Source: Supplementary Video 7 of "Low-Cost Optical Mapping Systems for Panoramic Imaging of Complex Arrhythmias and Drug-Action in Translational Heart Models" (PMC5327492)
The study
The authors build optical mapping systems from inexpensive industrial CMOS cameras and LEDs, and test them on isolated, perfused pig and rabbit hearts loaded with fluorescent dyes that report membrane voltage or intracellular calcium.

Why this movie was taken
It is part of the test of the low-cost CMOS camera in the rabbit heart. A whole heart from an adult female New Zealand White rabbit is Langendorff-perfused, given 10 µM blebbistatin to reduce contraction, and electrically paced at a 280 ms cycle length. Single panel, one camera view of the epicardium. Colour is normalized voltage-dye fluorescence (the dye is probably di-4-ANBDQPQ; not stated for this movie). The scale appears to run from black through red and yellow to white, with brighter presumably meaning more depolarised; no colour bar is shown. The camera recorded 120 × 160 superpixels at 400 frames per second (2.5 ms per frame); playback speed is not stated, and many file frames are repeats. No clock, scale bar or stimulation mark is visible in the supplied frames.

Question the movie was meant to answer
How does the voltage signal vary in space and time over the visible surface during pacing, and can this camera resolve it?

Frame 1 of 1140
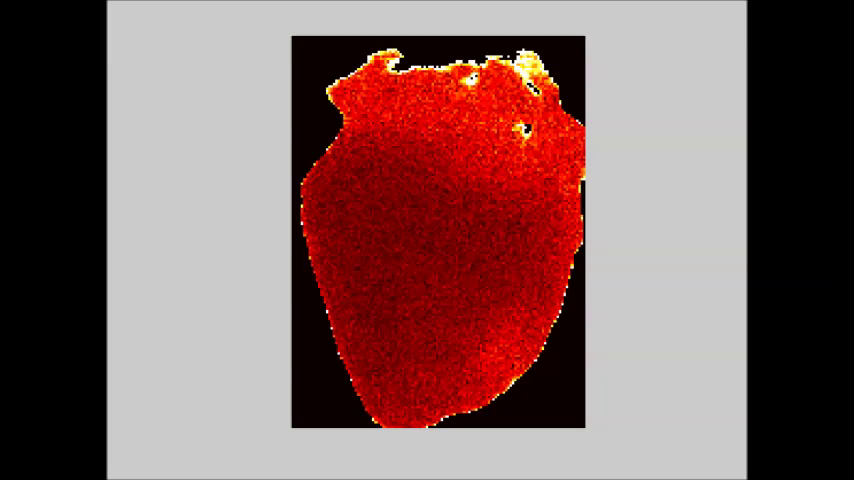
The ventricular muscle over most of the visible epicardium appears to be at or near rest, between paced beats: the voltage-dye signal is low across the broad mid-ventricular wall, with only pixel noise breaking it up. This is a whole rabbit heart, with atrial and vessel tissue at the base and the ventricles tapering to the apex, kept alive by perfusion through its coronary arteries. Each myocyte normally holds a resting potential near −80 to −90 mV, set mainly by inward-rectifier K⁺ current. A pacing stimulus opens Na⁺ channels, and gap junctions pass the depolarisation from cell to cell; L-type Ca²⁺ current then sustains the plateau until delayed-rectifier K⁺ currents repolarise the membrane. Blebbistatin inhibits myosin, so contraction should distort these signals less. Pacing every 280 ms tests whether the camera can follow activation and recovery across the surface.

The signal is higher toward the base and along one flank near the apex. Those cells may still be finishing repolarisation or starting to depolarise, but a single frame cannot separate these from uneven normalisation. The brightest pixels, on the outline and around small holes near the base, are probably edge artefacts from residual motion or weak dye signal, not depolarised cells.

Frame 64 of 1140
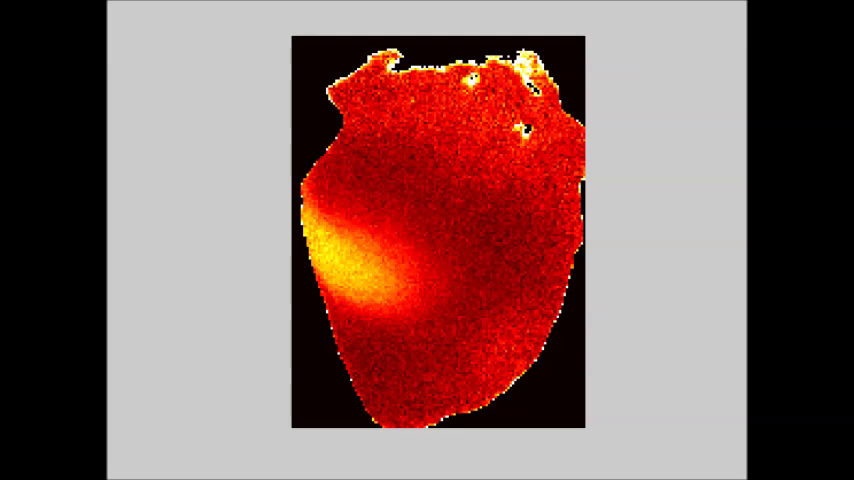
A new action potential has started in the ventricle and is spreading through resting muscle. After a quiet stretch, myocytes at the mid-ventricular margin depolarise as a small patch, which then grows brighter and extends inward across the wall. The signal rises first along a short oblique line just inside the visible margin, and the margin itself mostly follows a few milliseconds later if each camera frame is shown about twice. The wave therefore probably comes from a pacing site on the visible face, rather than rounding the margin from the hidden side.

Local current through gap junctions brings neighbouring cells to Na⁺-channel threshold. The active zone is elongated, running obliquely toward the apex. This fits faster conduction along the epicardial fibres than across them, as known in ventricular muscle, but fibre direction is not shown here. The soft front probably reflects light scatter and signal averaged over depth, as well as the upstroke itself.

The raised signal at the base and apical flank largely persisted through the quiet period, so uneven normalisation now seems likelier there than depolarisation or late repolarisation.

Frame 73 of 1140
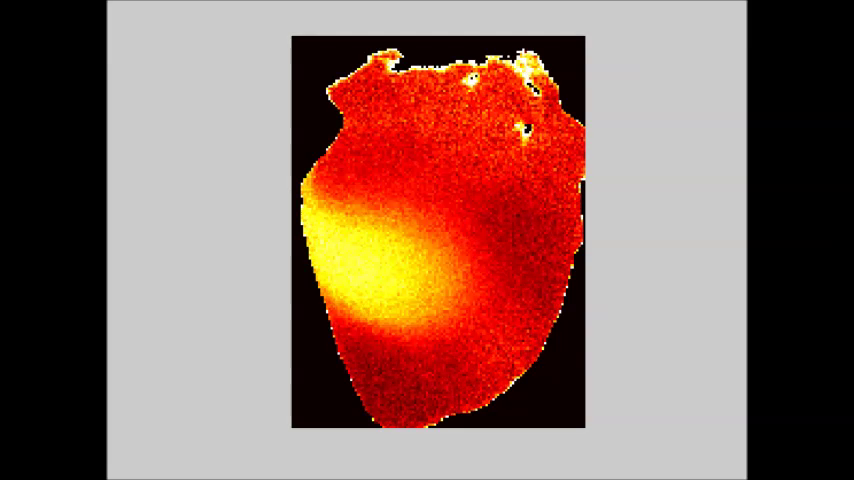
The depolarised region is growing as cells at its edge recruit resting neighbours. Myocytes behind the front climb closer to full depolarisation and show no sign of recovery, as expected early in an action potential lasting far longer than the upstroke. L-type Ca²⁺ current probably now helps hold them there.

The spread is uneven. The bright zone advances steadily across the mid-wall and broadens toward the base, while its apical edge near the margin of origin barely moves and stays steep. Much of the far wall and the apex remain near rest. Slower cross-fibre conduction could explain the lagging apical edge, but the rounder active zone makes its early oblique shape a weaker guide to fibre direction. A wave arriving from depth or from the hidden side could also shape this pattern.

Muscle on the basal side brightens only slightly, over a broad area ahead of the main front. This may be deeper activation seen through scattering tissue, rather than fully depolarised surface cells.

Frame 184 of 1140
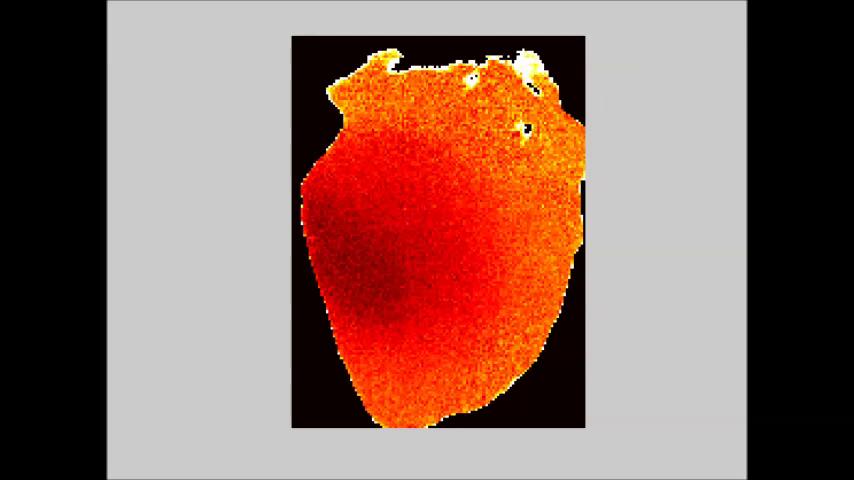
The ventricle has completed its activation and is now repolarising, beginning near where the wave first appeared. The far wall and the rim near the apex were the last to depolarise, and nearly the whole visible ventricle then shared a sloping plateau. Signal next falls in an oblique patch at the margin of origin, and the recovery spreads across the wall. That patch is now near rest, while myocytes on the far side and at the apex remain partly depolarised. Cells excited first thus broadly recover first, although local action potential duration may contribute.

Recovery is slower and more graded than the upstroke, as expected when Ca²⁺ current wanes and delayed-rectifier K⁺ currents grow.

The lagging apical edge noted earlier was brief, since most of the apex depolarised before the far margin.

At one basal corner, tissue rises only about a third of its full range with the ventricle, probably from underlying or scattered ventricular signal. It then climbs abruptly, within about 10 ms if camera frames are doubled, while the ventricle is already recovering, and fades. This is probably an atrial appendage firing separately, by retrograde conduction or its own rhythm, because contraction would be expected to change the signal more slowly.

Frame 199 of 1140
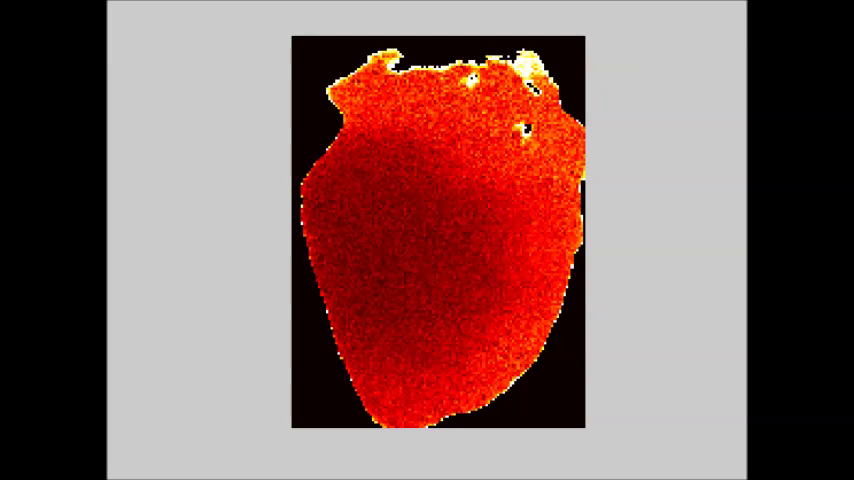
Repolarisation has now reached most of the mid-ventricular wall, and the myocytes there are close to rest. The first-recovered patch at the margin of origin hardly falls further, while the muscle around it catches up toward the base, the far wall and, more slowly, the apex. The steep voltage difference across the mid-wall therefore flattens into one broad recovered area.

Unlike the upstroke, this spread probably isn't cells triggering their neighbours. Each myocyte repolarises on its own schedule, set by when it fired and how long its action potential lasts, and gap-junction current smooths the differences. As voltage falls, inward-rectifier K⁺ current probably takes over the final return, and Na⁺ channels regain availability, so excitability should return first near the origin.

The far flank, apex and base are dimming too but remain higher. Some of that is late recovery. Since the base and apical flank also looked raised during the earlier quiet period, part of it is probably uneven normalisation.

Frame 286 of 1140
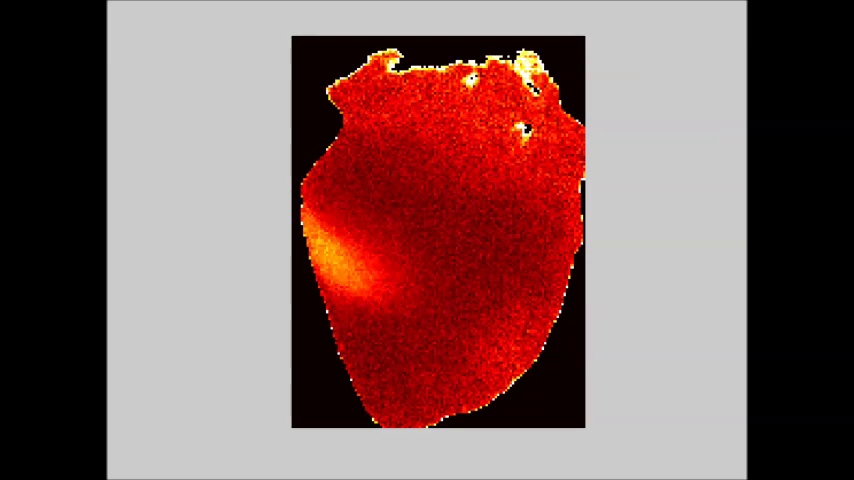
The ventricle finished repolarising, rested for roughly 75–80 ms if each camera frame is shown about twice, and has now fired its next beat from the same place. The far wall and most of the apex fell to the low mid-wall level soon after the last note, and the surface then stayed quiet. That rest probably let Na⁺ channels recover from inactivation, so the next stimulus found excitable muscle. Myocytes at the mid-ventricular margin then brightened faintly, and a strong oblique depolarised patch followed, reaching inward toward the apex while the rest of the ventricle remains near rest.

Its site and shape closely repeat the previous onset, so they are reproducible features of this paced beat. The signal again rises first just inside the margin, which favours a fixed stimulus on the visible face over a wave from the hidden side and revives fast conduction along fibres as an explanation for the oblique shape. On the same timing, the interval matches 280 ms, consistent with one-to-one capture.

The apical flank stayed raised throughout rest, further supporting uneven normalisation there.

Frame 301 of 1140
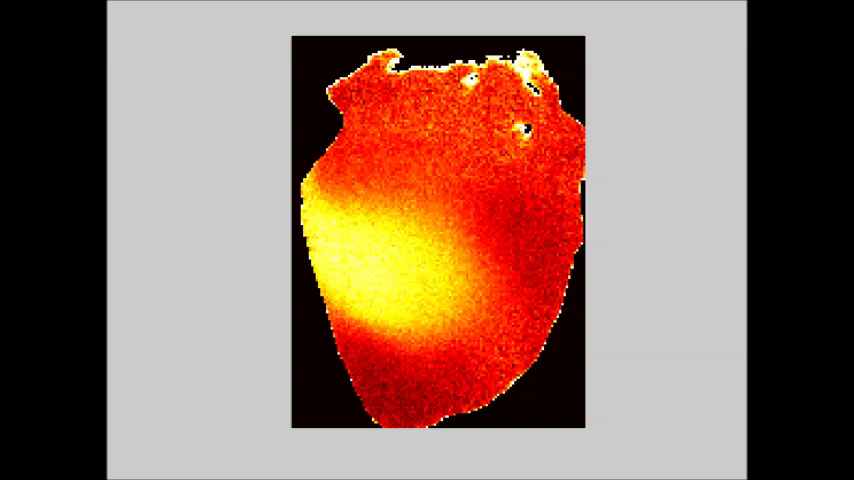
The second beat is spreading by the same route as the first: depolarised myocytes recruit resting neighbours, and the active patch at the mid-ventricular margin grows into a broad oval across the mid-wall. It advances fastest inward and widens toward the base, while its apical edge again moves little and stays steep. Because this asymmetry repeats, it probably reflects fixed anatomy, such as fibre orientation or wall depth, rather than noise or a chance delay.

Near the origin, the signal keeps climbing throughout the interval, roughly 19 ms if each camera frame is shown twice. A single ventricular myocyte normally fires its upstroke in a millisecond or two, so this slow rise probably sums many cells firing in turn through the depth and width that each pixel samples.

The basal ventricular wall also brightens weakly and broadly ahead of the front, as in the first beat. Deeper activation remains a likely cause, while the apex and part of the far wall stay near rest.

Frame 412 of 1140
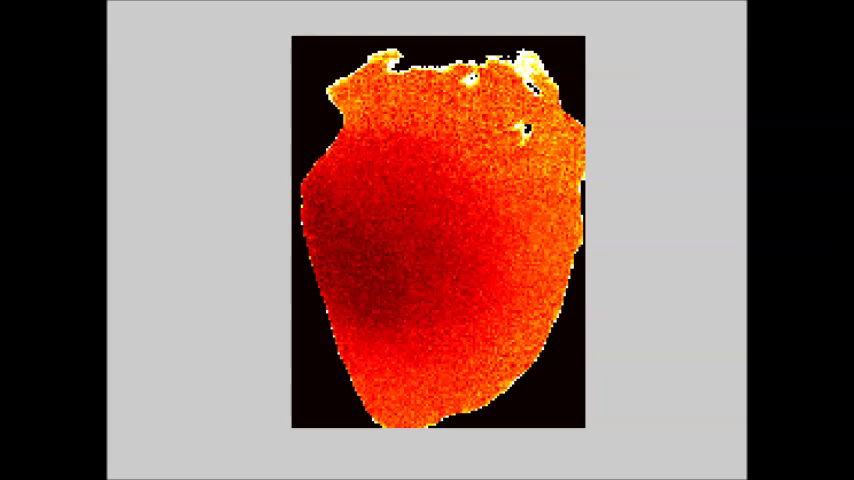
The ventricle completes its second activation, slopes down from a shared peak and is now well into repolarisation. The apex and most of the wall depolarise quickly, with the far flank last. Signal then falls first in an oblique patch at the margin of origin and spreads inward, leaving the mid-wall near rest while the far flank and apex lag. Activation takes roughly 40 ms if camera frames are doubled, but recovery is still incomplete about 80 ms after it begins, consistent with delayed-rectifier K⁺ current gradually overtaking a waning Ca²⁺ current. There is little flat plateau: cells have lost roughly a quarter of their signal by about 85 ms after their upstroke. The repeated sequence suggests a stable recovery gradient, set by activation time and perhaps local action potential duration.

The basal corner again rises only partway with the ventricle, then makes a second, abrupt rise during ventricular recovery. The delay after the ventricular onset, close to 117 ms, matches the first beat. This makes an independent atrial rhythm less likely and favours retrograde conduction; motion locked to the beat is a weaker alternative for so quick a rise.

The apical flank reaches a lower, noisier plateau, so its raised resting signal probably reflects weak dye signal stretched by normalisation.

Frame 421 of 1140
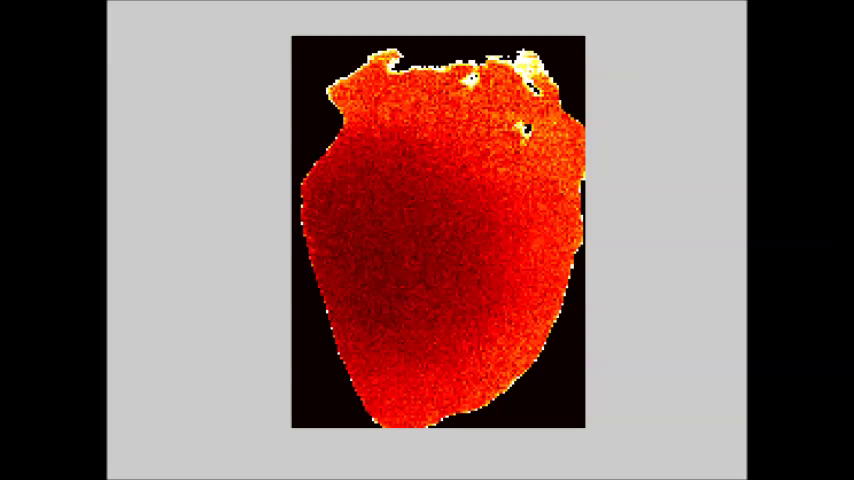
Late repolarisation of the second beat is now levelling the mid-ventricular wall. Myocytes in the first-recovered oblique patch barely fall further, probably because inward-rectifier K⁺ current already holds them near the K⁺ equilibrium potential. Their neighbours toward the base and far wall keep dropping to the same level, so the patch loses its outline within a broad recovered area. The apex and far flank fade at the same time but remain higher. This looks more like staggered local recovery than a sharp travelling front.

Over these roughly 11 ms, if camera frames are doubled, the voltage difference across the wall shrinks without vanishing. Recovered mid-wall cells are probably regaining excitability before the far flank. Such dispersion can favour re-entry after a badly timed extra stimulus, but none appears here.

Recovery follows the same order as in the first beat at nearly the same phase, with no obvious action potential alternans, although two beats cannot exclude it.

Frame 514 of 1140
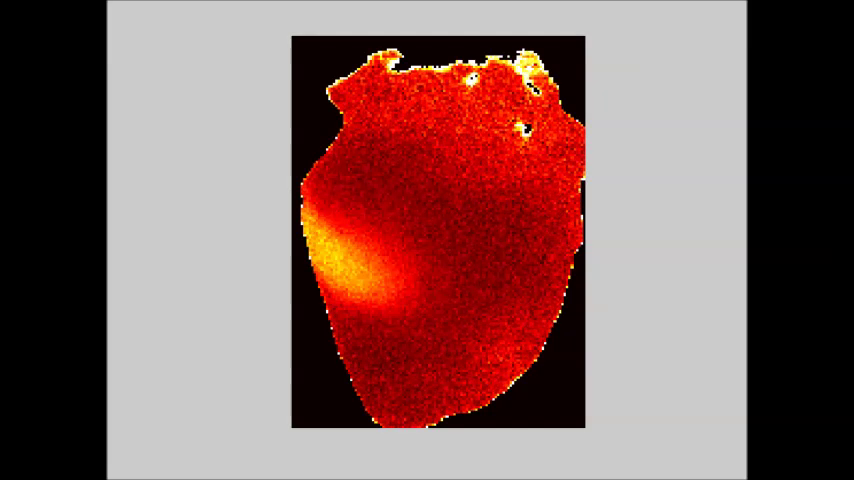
The ventricle has finished recovering from its second beat, rested, and launched a third from the same mid-ventricular margin. The apex and far flank, which lagged in the last note, drop most of the way to the mid-wall level within about 20 ms, if camera frames are doubled. The voltage difference across the wall was therefore brief and nearly gone well before the next wave, leaving little time for re-entry.

The surface then stays quiet for roughly 75–80 ms. Inward-rectifier K⁺ current probably holds the myocytes near rest while Na⁺ channels finish recovering. A faint patch then appears at the margin and, within about 19 ms, becomes a strongly depolarised oblique zone reaching inward toward the apex, with the remaining wall still near rest.

Three similar onsets, spaced close to 280 ms on this timing, support one-to-one capture from a fixed site over preferential propagation paths. The apical flank again stays slightly raised at rest, as expected from uneven normalisation.

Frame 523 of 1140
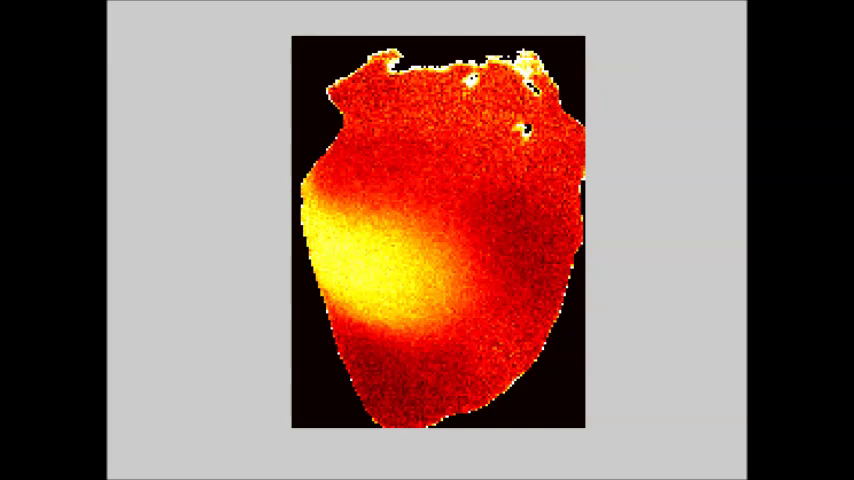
The third beat is now recruiting the mid-ventricular wall. Depolarised myocytes at the front draw resting neighbours to threshold, turning the oblique patch into a broad oval, while cells near the origin keep climbing toward the plateau. The inward front advances roughly 30% of the heart's visible width in about 11 ms, if camera frames are doubled. If this ventricle is 25–30 mm across, that is near 0.7 m/s. The apical edge near the origin moves only about a third as fast. Elsewhere in rabbit hearts, conduction measured about 0.76 m/s along fibres and 0.23 m/s across them [PMC7584464], so both the pace and the unevenness suit well-preserved Na⁺ current and gap-junction coupling in anisotropic muscle. The missing scale bar makes this a rough check.

The oval again widens toward the base behind a weak, diffuse rise, while its apical edge stays steep. A third repeat strengthens the case for fixed tissue structure shaping the route, and shows no obvious beat-to-beat conduction change. The far mid-wall and the apex on the origin side remain closest to rest, so activation is still incomplete.

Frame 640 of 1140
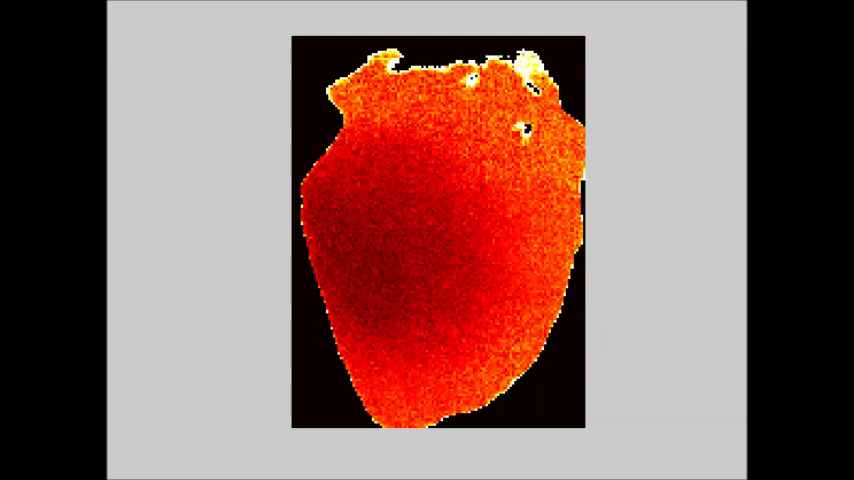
The third beat has completed activation, passed through its plateau and is now well into repolarisation. The front takes the apex and most remaining wall within about 25 ms, if camera frames are doubled, reaching the far flank last. Membrane voltage then sags slowly across the ventricle, probably as Ca²⁺ current wanes, before recovery starts at the margin of origin and accelerates as K⁺ currents dominate. Near the origin, the action potential lasts very roughly 140–150 ms, plausible for rabbit ventricle at this rate. The far flank trails recovery by about 45–50 ms, not much more than its activation delay, so activation time probably explains most of the gradient.

At the base, a second rise begins in the middle and far part about 95 ms after the ventricular onset. It reaches the far rim about 10–15 ms later and the opposite corner about 20 ms later, and all then fade. This ordered spread, with a rise of only about 10–15 ms at the rim and corner, strongly favours atrial activation by retrograde conduction over the slower contraction-linked motion. The repeated ventricular sequence again shows no obvious alternans.

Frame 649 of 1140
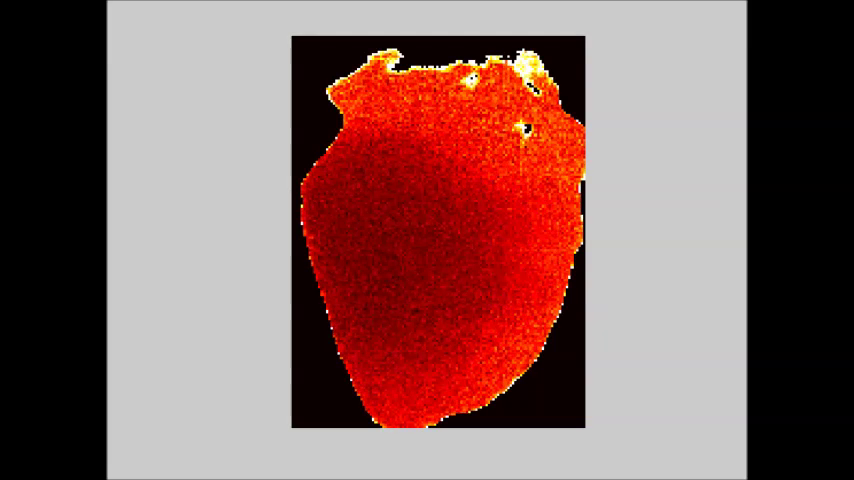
The third beat is in late repolarisation, and the recovered zone is widening from the margin of origin across the mid-wall and toward the apex. Cells in the first-recovered patch are already near their floor and barely change, while those beyond it keep falling. The edge of the low-voltage zone shifts by very roughly a sixth of the heart's width in about 11 ms, if camera frames are doubled. That is about half the activation front's pace. Cells still recover in the order they fired, but half-height action potentials last about 110 ms near the origin and about 120 ms in the mid and far wall, so recovery falls progressively further behind activation. The comparison is rough, because this edge is gradual and depends on the level chosen.

The far flank, apex and base dim more modestly and stay higher, so a voltage gradient remains, partly exaggerated by uneven normalisation. The basal tissue fades alongside the ventricle, as expected if a brief atrial action potential ends as ventricular recovery does. A third recovery in the same order still gives no sign of obvious alternans.

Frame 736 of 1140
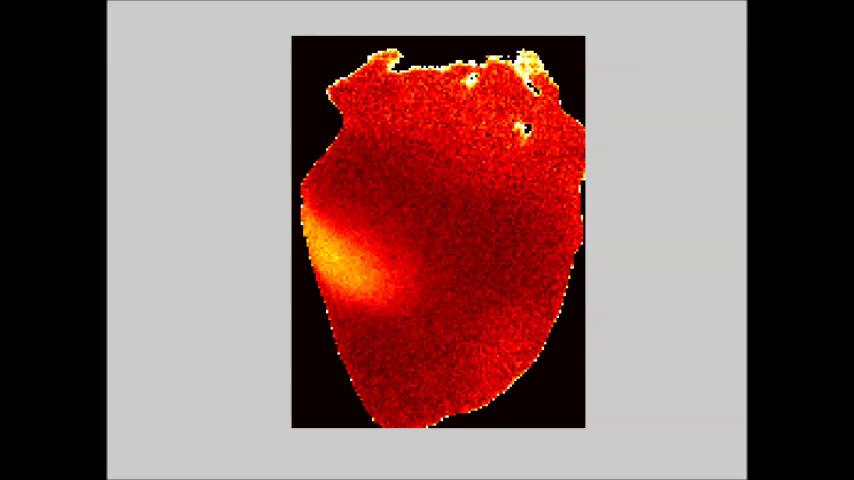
The ventricle has completed its third recovery, rested and begun a fourth beat from the same margin. The far flank and apex drop most of the way within roughly 20 ms, if camera frames are doubled. Quiet muscle then holds near rest for about 80 ms, probably clamped by inward-rectifier K⁺ current, before the margin brightens faintly. Within about 20 ms more, a strongly depolarised oblique patch reaches inward as Na⁺ current and gap-junction coupling recruit neighbours.

The far flank recovers late but, in earlier beats, was also activated late, so it probably gets nearly as much rest as the origin. In cardiac muscle, the preceding rest influences the next action potential's duration. Similar rest across the wall would therefore help explain why the sequence repeats without obvious alternans.

Four similar onsets at intervals near 280 ms on this timing fit stable one-to-one capture. The apical flank and base stay raised through rest, so that offset is still best read as uneven normalisation.

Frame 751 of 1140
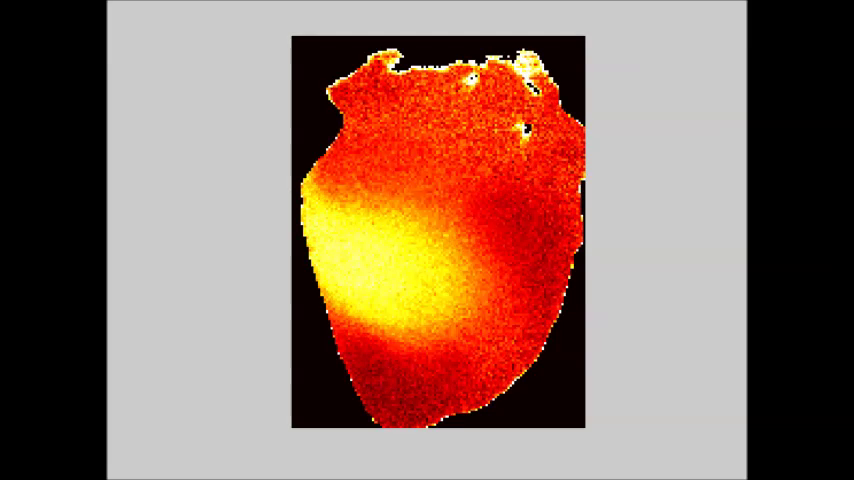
The fourth beat is recruiting the ventricle in two ways. Around the origin, depolarised myocytes bring resting neighbours to threshold, so the oblique patch grows over roughly 19 ms, if camera frames are doubled, into a broad oval nearing its plateau. Over about the last 9 ms, a band of basal ventricular wall about half the heart's width also brightens together to about a third of its range, and the muscle apical to the oval's leading end rises too. The far mid-wall and the origin-side apex stay low.

That near-synchronous basal rise covers too much tissue too quickly for the surface front alone. Activation has probably travelled through deeper layers, perhaps helped by the fast Purkinje network beneath the endocardium, and reaches the basal surface broadside. With a related dye in rabbit heart, most signal came from as deep as about 4.8 mm [PMC4400155], so deep muscle can contribute. The movie cannot show either route directly. If deep activation contributes, the earlier speed estimate near 0.7 m/s is an apparent surface speed, not pure epicardial conduction.

This fourth repeat again shows no obvious beat-to-beat change in route.

